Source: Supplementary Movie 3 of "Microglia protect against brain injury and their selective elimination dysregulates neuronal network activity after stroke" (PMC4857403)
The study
The authors block and then reopen the middle cerebral artery of anaesthetised mice with a remotely moved filament, and use two-photon imaging through a cranial window to follow microglia and neuronal calcium in the living cerebral cortex.

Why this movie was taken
To watch microglia and neurons together in the injured cortex over a period that includes a spreading depolarization, a propagating wave of neuronal depolarization. The mouse is a Cx3Cr1 GFP/+ reporter with its microglia present: microglia are green. Neurons carry the calcium sensor RCaMP1, shown in white (pseudocolour), brighter when calcium rises. Single panel; galvo-scanned images every 3 min. The red oval is not explained in the caption; it probably marks the neuronal cell body being followed. The printed clock reads 00:00 at first and 06:00 at last; its units are not stated, and it may restart after 60 min. No scale bar is visible.

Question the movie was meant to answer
How do the neuronal calcium signal and the nearby microglial processes behave over time, and is there any relation between them?

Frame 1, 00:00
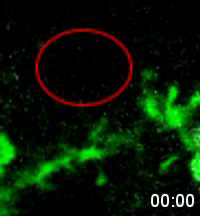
Microglia and neurons share this patch of injured mouse cortex. Microglia are the brain's resident immune cells, marked here by GFP from the Cx3cr1 locus. In healthy cortex their cell bodies mostly stay put while their fine processes extend and retract over minutes, touching synapses and neuronal cell bodies and sensing cues such as ATP through receptors like P2Y12. Neurons hold cytosolic calcium very low by pumping it out, at the cost of ATP. Ischemia strains that supply, and in a spreading depolarization neurons lose their ion gradients and calcium floods in. RCaMP1 should report that load, and the movie asks whether it relates to where microglial processes go.

At this moment the neuron presumably marked by the oval shows no RCaMP1 above background, so I cannot yet confirm a cell body or its edge. This does not prove low calcium: in the study's companion movie neurons with this sensor are visible at rest, so the display here probably cuts off resting signal and only a large rise would show. The microglia still have branches. Thick processes, some with swollen, bulb-like ends, run past the marked territory on two sides, and what are probably parts of cell bodies lie at the field margins. A faint tip already stops about a sixth of the oval's length short of one flank. The branches look rather stout, which might reflect the injury, but one coarse optical section cannot establish that or show which way any process is moving.

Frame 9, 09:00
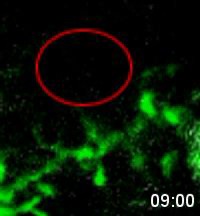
The microglia present a different set of arms in each section, while the marked neuron shows no RCaMP1 rise, so no large calcium load accompanies the change. From the branch running beneath the neuron's territory, two blunt, bulb-tipped arms stood out toward the oval at clock 03:00. By 06:00 one had given way to a broad swelling and the other had shortened. Now the swelling is gone, only faint thin arms remain on that side, and a bulb-tipped stalk extends away from the neuron. Beside the neuron, a faint thin strand shows at 06:00 and 09:00 near where a faint tip lay at 00:00, still well short of the outline. The main branch persists throughout, and no process has entered the oval.

This could be probing without net advance, with actin assembly and disassembly driving it. In other brain studies, bulbous tips accompany responses to local ATP, but no such source is visible here. With one section every three minutes, arms may equally have tilted or drifted out of plane; the branches also sit slightly to one side at 06:00, so the tissue does move. The frame spacing suggests the clock reads minutes and seconds.

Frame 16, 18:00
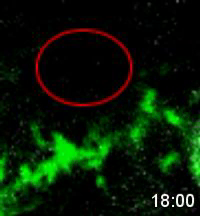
The microglia keep their basic branch layout over these nine minutes, and the marked neuron still shows no RCaMP1 rise, so nothing suggests a large calcium load or a call for contact. The branch beneath the neuron thickens into a broad node at 12:00, thins by 15:00 and thickens again by 18:00. The arm beside the node brightens, then fades, and none of the arms reaches the oval. The faint strand beside the neuron is lost at 12:00, shows again at 15:00 and is barely visible at 18:00.

A microglial branch could swell and shrink this fast, but the 18:00 view matches 12:00 much better than either matches 15:00, when the branches also sit slightly to one side. Small movements of the tissue, perhaps from pulsation or breathing, more likely carry a thick branch point out of the section and back.

Some changes last longer: the bulb-tipped stalk facing away from the neuron has dwindled, and short branches farther from it have not reappeared. These may be real retractions, consistent with ordinary surveillance, or may lie just outside the section.

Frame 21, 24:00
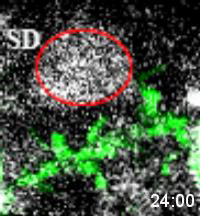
The spreading depolarization has reached this neuron and overwhelmed its calcium control. At 21:00, when the SD label is already on, RCaMP1 is still at the display floor; by 24:00 it fills the oval, confirming that the oval marks a neuronal cell body. Signal also rises outside it to about a third of the somatic level, probably in dendrites and axons, and most strongly in what may be another cell at the field margin, so this is a tissue-wide event rather than one cell firing. A changed display scale could lift some of the surrounding grain. In other work, NMDA receptors and voltage-gated calcium channels are both needed to start such a depolarization in cortical slices (PMC10408042); calcium probably enters here through both, faster than ATP-starved pumps can remove it.

The microglial branches persist through this surge. At 21:00 a curved arm lies close beside the soma, about 6% of the soma's length away, before any visible calcium rise. At 24:00 that tip is faint, while another arm beneath the neuron points toward it. Neither enters the oval, and small depth shifts could explain both changes. In the study's fast SD recording the front crosses its field in about three seconds, so three-minute sampling misses both onset and wavefront and cannot say whether calcium had begun to change elsewhere when the arm approached.

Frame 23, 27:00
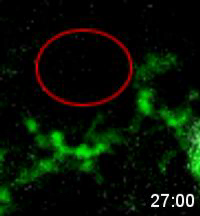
The neuron's large calcium load is no longer detectable within one three-minute interval. RCaMP1 in the soma is back at the display floor, and the surrounding neuropil and margin signals have fallen with it, as expected when a spreading depolarization passes and the tissue repolarizes. The microglial branches remain recognisable in this section, so a depth shift is an unlikely cause of the loss. In the study's fast SD recording, field calcium stays above half its peak for roughly 50 seconds, so a fall this quick is plausible. Repolarization probably closed the calcium entry routes, while Na⁺/K⁺-ATPase, calcium pumps and exchangers lowered calcium, implying that some ATP remained. Full recovery cannot be claimed, because a modest residual load would lie below the display floor. Acidosis is unlikely to explain the loss if the sensor resembles RCaMP1h, whose calcium-bound form has a pKa near 4.9 (PMC3586699).

The microglia respond unevenly, if at all. Bright branch area is about half that at 21:00, which could be slight retraction, dimming or depth. Beside the soma, the faint curved arm is broader again and lies close to the cell edge. Beneath the soma, the bulb-tipped arm seen before the surge stands out again, while its neighbour has faded to a thin strand. With no process entering the oval, there is no clear convergence on the neuron yet.

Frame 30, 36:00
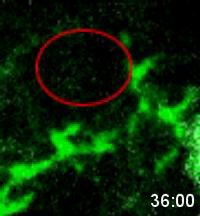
A microglial process has now reached the edge of the neuron's soma, about twelve minutes after the calcium surge was seen and with RCaMP1 still at background. The arm beside the soma was broad but dim at 30:00 and fainter at 33:00. By 36:00 it is a bright fork abutting the outline, with a small new tip farther along the same edge where no GFP showed before; together they line about a tenth of the outline, against a few percent at most earlier. If this is contact, it follows the surge rather than needing an ongoing large calcium load. Lingering ATP might guide it: in slices, outgrowth toward damage needs P2Y12 while ordinary surveillance does not (PMC5783715). Nothing here reports either.

The microglial branches as a whole were dimmest at 27:00 to 30:00 and then brightened. Potassium released in the wave may have reduced them briefly, as high potassium does in slices (PMC5783715), though a depth or signal change is as likely because background haze starts rising field-wide at 33:00. Beneath the neuron, the branch has thickened and carries a stout arm angled up alongside the soma, while the bulb-tipped arm farther along it faded by 30:00 and has not returned. The approach is therefore one-sided. The haze may exaggerate the thickening, and one section cannot prove membrane contact.

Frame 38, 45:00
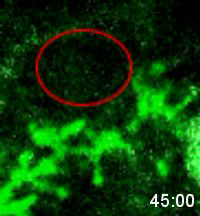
The microglia show a bushier set of processes after the depolarization, but not one aimed only at this neuron. Beneath the soma, the arm last seen at 27:00 is back at 39:00 in the place it held before the surge, lengthens by 42:00 and ends as a broad swelling at 45:00, while its neighbour keeps pointing toward the cell. Bulb-tipped arms also extend away from the neuron, and one that first showed as isolated spots is now a connected stalk, as it was at 09:00. Because these arms reappear in old positions, part of the bushiness is a standing arbor coming back into the section. The total area of bright branches nevertheless exceeds every earlier view, so some growth is possible, although the background haze roughly doubles too.

At the soma edge, the fork thins to a hook by 39:00 and the small upper tip is lost. By 42:00 and 45:00 a broader, dimmer arm lies low on the same flank, within about 5% of a soma length of the outline, with a faint detached tip beyond. The contact loosens, though the flank is not vacated. RCaMP1 stays at background, so neither the approach nor the loosening follows a visible calcium change. Actin-driven growth might respond to diffuse ATP or to potassium returning to normal, since depolarized microglia ramify less in brain slices (PMC5783715).

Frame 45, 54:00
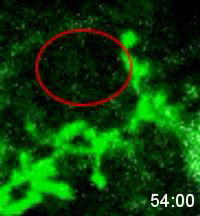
A microglial process now wraps along one flank of the neuron's soma, lining about 15% of its outline in this section, the most extensive apposition so far, about thirty minutes after the calcium surge was seen. At 48:00 a thin, broken strand ends in a faint tip where the small tip stood at 36:00. By 51:00 the tip is a bright bulb, and by 54:00 a nearly continuous, thicker process follows the cell edge and slightly overlaps the outline, probably lying against or over the membrane rather than inside the cell. The tip persists through three samples at a site that was empty before the surge, and the background haze hardly changes meanwhile, so this branch has probably grown back along the same side rather than merely become easier to see.

RCaMP1 stays at background, so no large renewed calcium load visibly prompts the contact or follows it. Lasting purinergic or surface cues might hold the process there, but chance surveillance remains possible. Beneath the soma, an arm lengthens toward the neuron at 48:00, vanishes at 51:00 and returns shorter, while its neighbour does the reverse, stout at 51:00 and only a speck at 54:00. Such exchange suggests depth shifts or probing without net advance.

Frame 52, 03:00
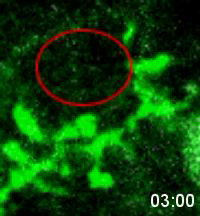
The microglial hold on the neuron breaks from a continuous wrap into separate contacts without clearly being given up. The clock restarts after 57:00, so this is about 39 minutes after the calcium surge was seen. The tip and the mid-flank contact are already separate at 57:00, yet together they line about 13% of the outline then, 16% at 00:00 and 11% now, close to the 15% at 54:00. The tip stays as a bulb through 00:00, then thins to a sliver, while the mid-flank contact point persists. From that point a side arm, short at 57:00, lengthens and thickens away from the soma.

Beneath the soma, toward its far side, a faint speck becomes a wedge, then a stout rod extending past the neuron. The rod occupies the place of the arm that was stout at 42:00 and 51:00, so it may be the same arm returning to the section or re-extending rather than a new outgrowth; the changing node and arms nearby may likewise partly reflect depth. RCaMP1 stays at background, so neither contact nor arm movement tracks a visible calcium load. Branches growing both toward and away from the cell suggest diffuse cues or surveillance as much as targeting.

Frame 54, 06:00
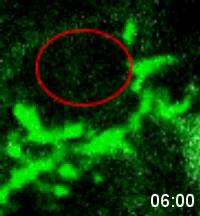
The microglia still hold the mid-flank contact about 42 minutes after the calcium surge, and partly rebuild around it. The process thickens at the soma edge while its side arm tapers to a thin, slightly longer tip, and the separate tip farther along that flank is fuller again. The 03:00 sliver was therefore not a steady withdrawal.

Beneath the soma, the rod now joins the neighbouring arm, whose broad end has shrunk and drawn back. The bulb-tipped stalk pointing away is reduced to a speck while other bulbs brighten. This is a single sample, so actin-driven turnover and a depth shift both fit.

RCaMP1 remains at background. Across the movie, the longest-lasting apposition follows the depolarization rather than accompanying the calcium peak, so lingering purinergic or membrane cues could sustain it, though neither was measured. GFP brightness also rose across the whole field after 33:00, so some of the gain in visible contact may be visibility. However much of it is growth, an arm was already close at 21:00, and the neuron's calcium signal fell before firm contact. One neuron and one wave cannot show that the surge attracted microglia or that contact protects the cell.

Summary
Microglia survey cortex with motile processes, while neurons spend ATP to keep cytosolic calcium low. Reading the clock as minutes and seconds, the movie lasts 66 minutes. Through 18:00 the marked neuron shows no detectable RCaMP1 rise, and microglial arms change around it without reaching it, although a faint strand shows beside it in several sections. The spreading depolarization label is on by 21:00, when one arm is already near the soma. At 24:00 calcium fills the soma and rises around it, probably through voltage-gated and NMDA-receptor channels. By 27:00 the signal is back to the display floor, so pumps and exchangers probably still had some ATP.

A microglial process abuts the soma at 36:00, loosens by 45:00, then returns along one flank, lining about 15% of the outline at 54:00. That wrap splits, but separate contacts still line 11 to 16% through 66 minutes (printed 06:00). Arms beneath the neuron come and go in the same places, so part of their change is depth. Actin-driven growth guided by lingering ATP could explain the flank contact, though neither was measured.

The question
The movie answers this partly. The neuron shows one large calcium rise, caught only at 24:00. Smaller changes would be missed: neurons with the same sensor are visible at rest in the study's companion movie, whereas resting signal is probably cut off here. Microglial processes change throughout, and their apposition to the soma is closest and longest-lasting afterwards (36:00, then 48:00 to 66 minutes). The relation is therefore one of sequence: contact follows the surge by about 12 to 30 minutes, without any further large calcium rise. Cause is not shown. An arm was already close at 21:00, other branches point away, GFP brightness rises field-wide after 33:00, and this is one neuron, one wave and one optical section, without a control. The brightening cannot easily account for the new tip along the upper flank, where no GFP showed before 36:00. Whether contact affects neuronal calcium or survival cannot be judged.

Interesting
1. Microglia return to the same flank of the soma at 36:00 and from 48:00 onward. This could mark a preferred membrane site, like the somatic purinergic junctions described in other work (PMC12782555). Confidence is low to moderate, since a nearby parent branch, with a faint strand there before the wave, would also favour that side. Test with volume imaging, P2Y12 blockade and electron microscopy of the same contact.

2. At the field margin, GFP and RCaMP1-channel signals overlap in what may be a cell body. Their ratio stays nearly constant before and after the wave and exceeds that in other microglial branches about fourfold, and the RCaMP1 signal there surges at 24:00. A neuron lying against a microglial soma fits best; engulfed material, autofluorescence or bleed-through may add to it. Confidence is low to moderate. Test with spectral separation and lysosomal staining.

3. GFP-channel haze rises across the field from 33:00 and stays high, over the soma too, though less than beside it. In the companion movie, without a marked wave, it is steady for 42 minutes. Altered autofluorescence, tissue swelling or unresolved fine processes after the wave could cause it; a focus or gain change is as likely. Test with z-stacks, GFP-negative mice and a volume marker.

